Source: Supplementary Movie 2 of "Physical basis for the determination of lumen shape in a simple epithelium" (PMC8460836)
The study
The authors grow Madin-Darby Canine Kidney (MDCK) cells in Matrigel, where they form hollow spheroids, and test which physical factors (pressure in the lumen, cell cortical tension, size of the lumen-facing apical surface) influence lumen shape.

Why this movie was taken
It is the test of cortical tension. Live spheroids expressing Lifeact-RFP, a marker of actin filaments, are filmed before and after a drug is added. Left panel: DMSO vehicle control. Right panel: a cocktail of latrunculin A (1 µM), Y-27632 (20 µM), ML-7 (20 µM) and nocodazole (50 µM), intended to disrupt the actomyosin and microtubule cytoskeletons. The treatment labels are absent in the first frame and present in the last. Contrast appears inverted, so darker means more Lifeact-RFP. The matching figure shows single-plane images. The apical surface faces the central lumen; the basal surface is the outer one. The printed clock runs from -6 to 34 m (read as minutes from addition) in 21 frames, so about 2 min apart. Scale bar 10 µm.

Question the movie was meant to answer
What, if anything, happens to the Lifeact signal, the lumen and the whole spheroid after each treatment?

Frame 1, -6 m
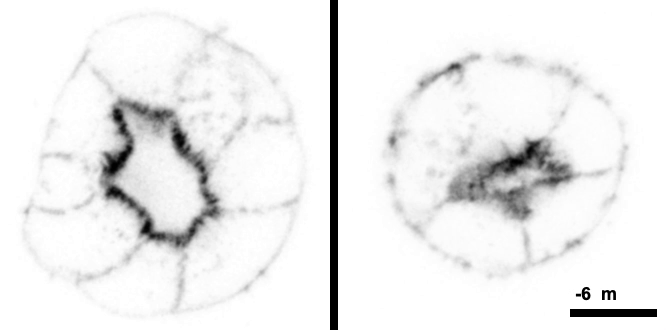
Each spheroid is a closed, one-cell-thick epithelium of MDCK cells around a fluid-filled lumen. The cells point their apical surfaces inward and their basal surfaces toward the Matrigel, and they adhere to one another along lateral walls. In MDCK epithelia generally, tight junctions seal the apical borders, ion transport draws water into the lumen, and cortical actomyosin lets the cell surfaces resist or pull against that pressure.

Before drug addition, both spheroids are polarised. Lifeact-RFP is densest apically and much thinner on lateral walls, and the short bristles along the control's apical band are probably actin-filled microvilli and their rootlets. Neither lumen is round. The control's is open but angular, with some apical surfaces bowing inward and corners near cell-cell contacts, whereas the other is a narrow, folded cleft whose diffuse patches suggest apical membrane cut obliquely. That spheroid also has patchier, stronger basal actin, so each is best compared with its own baseline.

An inflated, pressure-dominated lumen should tend toward roundness, so these shapes suggest that cell mechanics or excess apical membrane matters. The cocktail will test this: latrunculin sequesters actin monomers, Y-27632 and ML-7 inhibit the kinases ROCK and MLCK that activate myosin, and nocodazole depolymerises microtubules. If cortical tension holds the irregular shape, the lumen should change as actin is lost.

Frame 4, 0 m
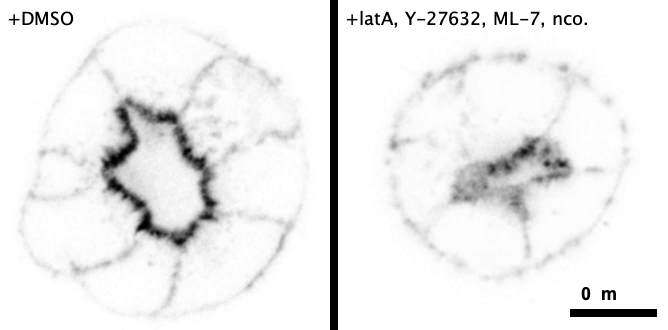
Up to drug addition, both epithelia hold their lumen shape, so the irregular form is stable over minutes and not a passing contraction. In the control, the same corners and inward-bowed apical surfaces persist while the apical actin band changes only in fine texture, probably from turnover and movement of microvilli and their rootlets. Its lateral walls shift more, especially around one cell whose borders become clearer and more curved, suggesting slow cell rearrangement or a slightly different optical plane.

The spheroid about to receive the cocktail still has its cleft-like lumen, but its apical Lifeact has become paler and more punctate, and a strong basal actin streak has largely faded. Both changes are already evident by -2 min, before the marked addition, so they cannot be credited to the drugs. Focal drift, photobleaching or ordinary actin remodelling could explain them. The 0 min state is therefore the fairer baseline, and only a faster or larger later loss should count as a drug effect.

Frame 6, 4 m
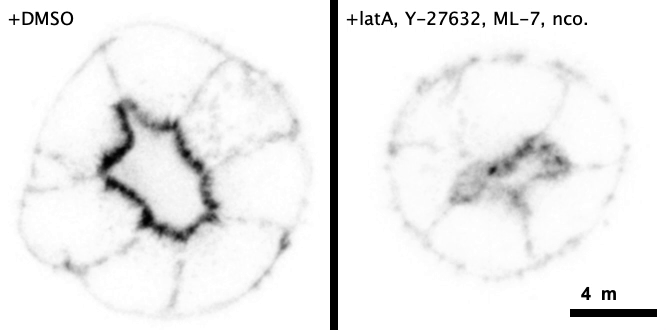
Four minutes after addition, the cocktail has not visibly collapsed the cortex. The treated cells keep a Lifeact-rich apical surface, lateral walls and an unchanged outer outline. Their apical actin is about a fifth paler than at 0 min, but its dark puncta stay distinct, so the filament clusters have dimmed without visibly dissolving. Most of that loss falls between 0 and 2 min, when the control dims by about 5% too, so adding liquid may have disturbed the imaging. The average rate otherwise matches the fading seen before addition, so no drug effect is established. The drugs must still diffuse through Matrigel and into the cells, and latrunculin removes filaments only as fast as they turn over. Microvillar actin need not be slow: intestinal brush-border bundles recycle rapidly (PMC11058337).

The DMSO control is the livelier epithelium. One cell's apical surface bows progressively further into the lumen, the opposite lower-side surface straightens, and the corner at a narrow cell sharpens. Small basal actin foci also strengthen. Local imbalances in cortical tension could drive this, though slight focal drift may contribute. The control lumen is therefore stable overall but not static, and a convincing drug response must exceed this remodelling.

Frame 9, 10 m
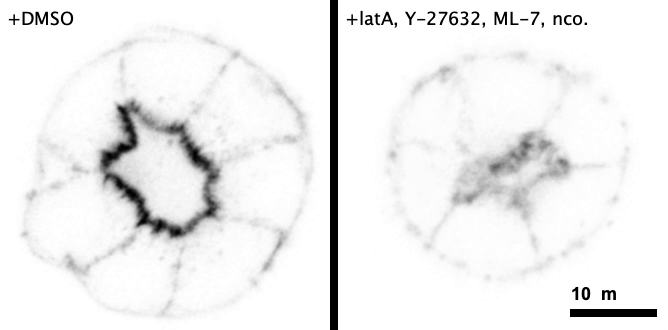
The treated cells keep fading, but more slowly than before the drugs went in: their total Lifeact falls about 13% between 4 and 10 min, against about 25% in the six minutes before addition. The darkest apical clusters become paler and start to look mottled, and some basal patches thin. This is therefore not yet evidence that latrunculin is depleting filaments. The control's steady apical band does not exclude photobleaching either, because it did not fade before addition, when this spheroid did. The lumen stays a cleft about 6 by 2 µm, and lateral walls and outer outline persist. If cortical tension has begun to drop, lumen shape has not followed.

The control cells keep remodelling around a lumen of similar size. The inward-bowed apical surface sharpens into a wedge. The narrow cell beside it tapers as its two lateral walls converge toward the lumen, while the large neighbour below keeps its basal bulge, which has begun to draw in slightly. Another cell loses its speckled Lifeact while its basal edge sharpens, probably because grazing basal cortex leaves the optical plane. Some apparent rearrangement may therefore be cell movement or focal drift.

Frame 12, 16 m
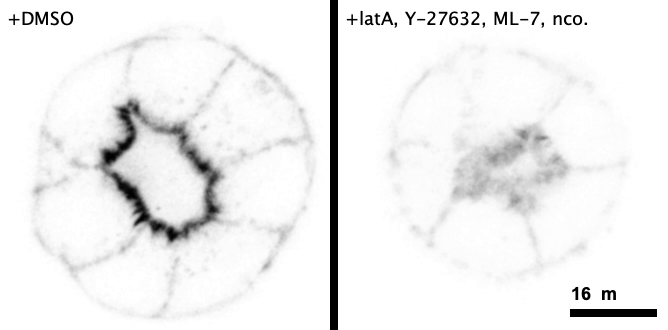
The treated cells now show a change in how their actin is arranged, beyond simple fading. The dense apical clusters stand out less from the haze around them, and the basal outline loses more than a quarter of its signal in six minutes, faster than the apical surface. At least two lateral walls hold their Lifeact over the same time. Uniform bleaching should dim every surface in proportion, so this unevenness is the first reasonable sign of filament loss, probably as latrunculin captures monomers. A slow tilt or shift of the optical plane could still contribute. The persisting walls give no sign that cell contacts have failed.

The cleft has just begun to open at its wider end, but the lumen remains irregular and the outer outline is unchanged. Continuous high cortical tension therefore seems unnecessary to hold a non-round lumen on this timescale, although residual tension cannot be excluded.

Control cells keep a dense, bristled apical band. The inward wedge relaxes into a rounded bow, so its sharpening was reversible, and the neighbouring cell's basal bulge flattens, largely erasing the notch beside it. Fluctuating local tension or cell movement through the optical plane would fit.

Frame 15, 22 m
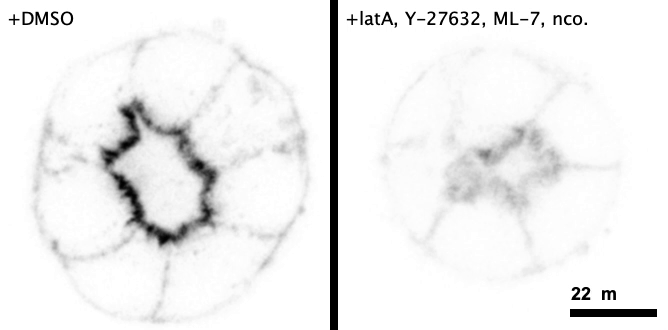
The treated cells keep losing actin at their free surfaces while the cells stay in place. The apical Lifeact pales a little further, its sharp clusters soften except for one persistent dense spot beside the lumen, and the basal outline falls by another quarter. The lateral walls behave differently: those on two flanks become clearer and more continuous, so contact-associated actin probably outlasts the free cortex, or those walls now stand more upright in the optical plane.

From about 18 min the lumen visibly opens, from a cleft roughly 2 µm wide to a more compact, four-sided gap about 3 µm wide, larger by about a third to two-fifths. Because apical actin is thinning at the same time, relaxation of the apical surface could explain it. The spheroid also shifts slightly from about 16 min, so a changed plane is an alternative. The lumen is less elongated but stays angular, so losing much of its actin has not made it spherical.

The control cells retain a dense, bristled apical band and a similar lumen. The inward-bowed surface sharpens back into a wedge, so this cell's apical shape fluctuates reversibly, probably through changing local tension. The lateral walls of the narrow cell nearby become patchy, more likely from that cell leaving or tilting through the optical plane than from junction loss, since its apical border remains continuous.

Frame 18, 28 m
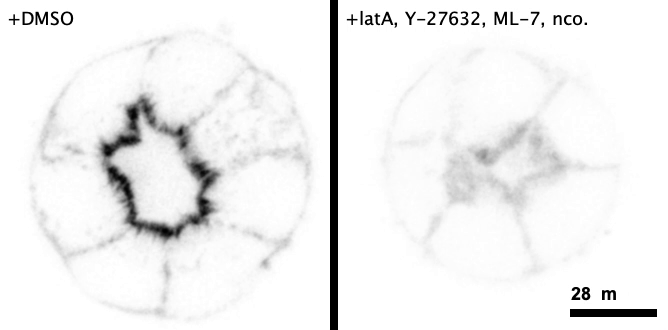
The treated cells lose actin more slowly now. Their total Lifeact falls only about 9% in six minutes and the basal outline hardly changes, while the remaining apical speckle smooths into an even haze by about 26 min, apart from one dense spot. This fits latrunculin having dispersed most dense filament clusters. The clear lumen becomes a sharper diamond about 4.8 by 3.6 µm, roughly half as large again as the cleft at addition, so the opening noted earlier was not a one-frame shift, although a changed optical plane remains possible. Its corners lie near the lateral walls, which are still distinct and reach the thin basal outline, so cell contacts probably hold. Fairly straight apical faces suggest that pressure is not strongly bulging them. With so little organised actin left, the angular lumen is hard to ascribe to high cortical tension alone.

Control cells keep a dense apical band with bristles reaching into the cytoplasm, probably microvillar rootlets. The lower apical surface flattens, one curved lateral wall straightens, and the inward wedge persists, showing continued remodelling around a stable lumen.

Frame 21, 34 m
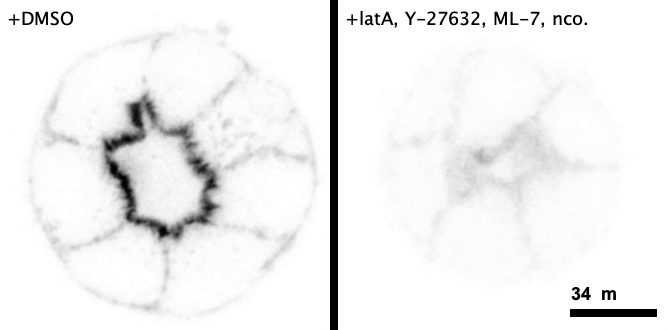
The treated cells now appear to release Lifeact into their cytoplasm. A faint cytoplasmic haze appears first in a single cell at 30 min, stopping at its lateral wall, and by 32 min it has roughly doubled in the two neighbouring lower cells and risen in others. In the same step apical Lifeact drops by about a sixth, the basal outline by more than a fifth, and the lateral walls become faint and blurred. Bleaching cannot raise the cytoplasmic signal, so this is the best sign here that filaments are dissolving and freeing their probe. Some defocus probably adds to the blur, but a haze that starts in one cell and respects its border is not easily explained by focus alone. The clear lumen shrinks from a diamond to a slanted gap about 3 by 2.4 µm, partly perhaps because that blur fills it, so the widening was not lasting.

Even so, the treated spheroid keeps its size, its recognisable cell borders and an irregular lumen, neither becoming spherical nor closing. High cortical tension therefore seems unnecessary to keep the lumen non-round over half an hour. Low luminal pressure with ample apical membrane would fit, but this movie tests neither.

Control cells keep dense, bristled apical actin and the inward wedge, while the apical surface facing the speckled cell straightens and the lower one becomes more pointed. Their lumen stays similar in size.

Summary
MDCK cells form a sealed, one-layered epithelium around a fluid-filled lumen. Actin is densest beneath the apical surface and thinner laterally and basally. Luminal pressure, cortical tension and the amount of apical membrane could together set the lumen's shape.

At -6 min both lumens were already irregular: the control's open and angular, the other a folded cleft. The second spheroid lost about a quarter of its Lifeact-RFP before addition, and this fading slowed rather than quickened afterwards. From 10 to 16 min the pattern changed: apical clusters lost contrast and the basal outline thinned while some lateral walls held their signal, then became clearer. From about 18 to 28 min the cleft, about 2 µm wide, opened into a diamond about 3.6 µm wide. At 30-32 min a cytoplasmic haze appeared, first in one cell and then in others, as the cortex dimmed and blurred and the clear lumen shrank. Spheroid size and recognisable cell borders persisted.

Control cells kept dense, bristled apical actin throughout. One inward-bowed apical surface sharpened, relaxed by 16 min and sharpened again, and a basal bulge flattened, while the lumen stayed open.

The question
The movie answers this partly. Under DMSO, apical Lifeact stays strong, the lumen changes little in area and remains irregular, and the spheroid keeps its size. After the cocktail, Lifeact falls strongly at the apical and basal surfaces, and later on the lateral walls. The lumen becomes less elongated for a while but never spherical, does not close, and the spheroid keeps its size (compare 0, 16, 28 and 34 min). High cortical tension therefore seems unnecessary to keep the lumen non-round for about half an hour.

Dimming alone is weak evidence of drug action, because it was fastest around addition and began before it. The uneven loss and the late cytoplasmic haze are better evidence of filament loss. Possible focal drift, one spheroid per treatment and a single plane limit this. Tension, pressure and volume were not measured, microtubules were unlabelled, and the combined drugs cannot be separated.

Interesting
First, the cytoplasmic haze starts in one treated cell and stops at its border. Cells may cross a threshold of filament loss at different times, or defocus may add to it. Confidence is fairly high for the haze, moderate for probe release. Z-stacks with a soluble marker and phalloidin staining would test it.

Second, actin at some lateral walls outlasts the basal outline between 12 and 28 min, and one dense apical spot persists to the end. Contact-associated filaments may turn over more slowly, or the walls may have turned upright in the plane. Confidence is moderate for the pattern, low for the cause. FRAP of lateral, basal and apical actin would test it.

Third, the treated lumen opens and then shrinks as actin is lost. Apical relaxation could open it under pressure, measured at about 65 Pa in other MDCK cysts (PMC12238380), and later leakage or cell bulging could narrow it. A moving optical plane could mimic both. Confidence is fairly high for the in-plane opening, low for the cause and for the final narrowing. Membrane-labelled 3D imaging with lumen puncture would test it.

